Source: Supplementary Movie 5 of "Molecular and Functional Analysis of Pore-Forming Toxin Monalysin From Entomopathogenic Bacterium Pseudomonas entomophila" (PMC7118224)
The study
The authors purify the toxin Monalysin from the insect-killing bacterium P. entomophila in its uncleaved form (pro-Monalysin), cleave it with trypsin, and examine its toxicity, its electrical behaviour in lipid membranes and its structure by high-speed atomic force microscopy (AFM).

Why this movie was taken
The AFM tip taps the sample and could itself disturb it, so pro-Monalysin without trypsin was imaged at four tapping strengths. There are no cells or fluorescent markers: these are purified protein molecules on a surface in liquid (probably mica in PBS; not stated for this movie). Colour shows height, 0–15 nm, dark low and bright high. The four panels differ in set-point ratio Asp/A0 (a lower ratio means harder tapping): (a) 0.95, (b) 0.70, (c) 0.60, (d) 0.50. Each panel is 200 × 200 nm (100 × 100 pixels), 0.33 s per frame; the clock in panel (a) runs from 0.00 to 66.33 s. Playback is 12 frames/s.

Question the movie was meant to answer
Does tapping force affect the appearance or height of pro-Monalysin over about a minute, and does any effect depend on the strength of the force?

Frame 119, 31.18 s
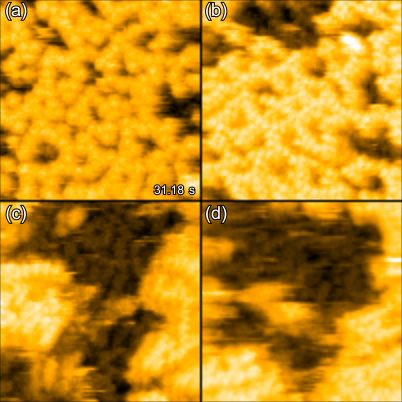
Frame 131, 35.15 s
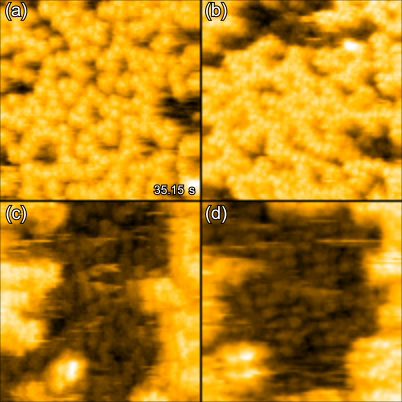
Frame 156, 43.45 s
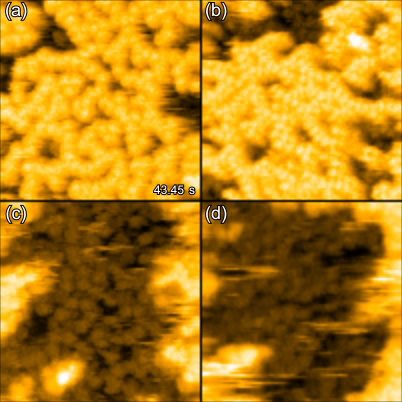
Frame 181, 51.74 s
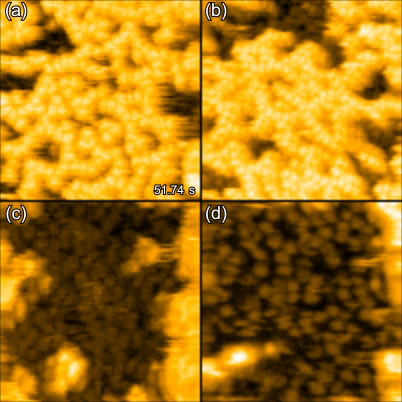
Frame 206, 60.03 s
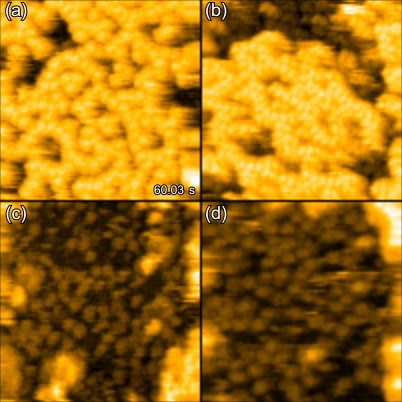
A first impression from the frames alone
Hard tapping exposes a low, packed second level of rounded pro-Monalysin units instead of clearing the surface. Seen: where the tall layer is lost, the floor resolves into rounded units about 10-15 nm across in both hard-tapped panels. The floor persists to the end. Earlier notes put the step at about 8 nm and the exposed units at about 3-4 nm. Known: structural work describes the pro-form as two stacked nine-subunit discs. Inference: the tip may split double discs at their mutual interface and leave the substrate-bound half, a mechanical mimic of what proteolysis does. Whole oligomers stacked in two layers remain possible.

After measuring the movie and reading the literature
Hard AFM tapping leaves low, single-disc-sized toxin units
Hard tapping with the microscope tip replaces tall toxin particles with a layer of rounded units about a third as tall, which the authors already reported and explained as splitting of double-stacked discs.

Pro-Monalysin is a double-stacked ring, and the question was whether hard tapping clears the tall particles off the surface or leaves part of each behind. Some limits come first. There is one recording per force, the movie cannot show which interface breaks, and my test of one disc left per particle failed technically. The supplementary figure that plots this experiment could not be opened; I read its legend.

What is seen holds in 2 of 2 hard-tapped panels. By 66 s the tall area falls to 0.12 in c and 0.10 in d, against 0.78 in b and 0.98 in a. The surface drops by 8-9 nm at the edges, and the floor is made of rounded units with peaks of about 4-4.5 nm, 11-12 nm apart. Their spacing beats all ten phase-randomised copies in 50 of 54 frames of c and 54 of 54 of d, and resembles that of genuine single discs in Movie 6, 10.6 nm.

The best explanation is that the tip splits the double discs and the lower one stays. Step plus unit height gives about 13 nm, near the published 14.0 nm of one particle, which speaks against two layers of whole oligomers. Trypsin leaves a similar floor, and active discs survive hard tapping at 0.60. Several measurements fit less well: units read below 5 nm, the tall layer reads about 11-12 nm, late spacing in d is 12.3 nm, and c and d lose their tall layer at almost the same rate. An arbitrary zero, tip compression or differences between recordings could cause these, but I did not test that. Single discs already lying in gaps may contribute, since low material is present there in Movie 1. The link to proteolysis is a resemblance of product only; the paper leaves open whether the force-made product is active.

None of this is new. The paper reports the change from ~14 to ~5 nm without trypsin, its force dependence, and the weak disc-disc interaction, and Fig 7 draws the splitting. It counts eight subunits per disc for this native toxin, not nine. The nearest other paper I opened is PMC5684232, where proteasome double rings split on treated mica or through a partner protein.

One side lead remains: loss advances from existing openings, 0.098-0.143 per 2 s at 10-15 nm against 0.004 in gently tapped a. Ordinary edge erosion would do the same. The finding is real, reasonably read and already published, so I score it low.

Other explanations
1. Whole oligomers in two layers, top one removed: about 3%. Against: a whole pro-particle is published as 14 nm, units here are about 4-4.5 nm.
2. Single discs already on the mica between tall particles, uncovered or spreading into space vacated by whole particles: about 8%. For: low material lies in gaps at gentle tapping in Movie 1, and Monalysin moves on mica. Against: Fig 4D gap floor is about 1.5 nm beside 14 nm tops. Not excluded as a partial contribution.
3. Tall particles swept away, single discs adsorbed from solution: about 2%. Floor is occupied in newly opened areas, though 0.33 s per frame cannot exclude fast refilling.
4. Compression, unfolding or display scaling: about 2%. Tall and low populations coexist in one frame at one force and panel (a) does not change; modest compression could still explain the low heights.

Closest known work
PMC7118224 (opened): same movie, same observation, same explanation; nothing in the finding is left as new.
PMC5684232 (opened): proteasome alpha7 double rings bisected into half-height single rings on APTES-mica or by alpha6, seen by HS-AFM. Same: stacked double ring splits at its interface. Differs: cause is substrate affinity or a partner protein, not tip force.
PMC3182943 (opened): recombinant Monalysin oligomer, 546 kDa, about 18 monomers; no force experiment in the passages read.
PMC7496922 (not opened, search abstract only): HS-AFM tip disrupts streptavidin-biotin binding.
The crystal-structure paper (ref 26) was not found in two searches.

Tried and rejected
Density of floor units against tall particles (one disc left per particle): no conclusion, as the detector undercounts packed fields and barely beats noise on the tall layer. First colour-scale model did not fit; green proved linear. Movie 7 as untapped height control: tops read about 12 nm on the stated 0-15 nm scale but about 5 nm on 0-6 nm; the text says 5 nm, so the legend scale may be wrong (inference), and the movie cannot settle the height. A first run of the per-frame test returned nothing and was repeated on alternate frames. Searches for tip-force splitting of another double ring found none, a limited search.

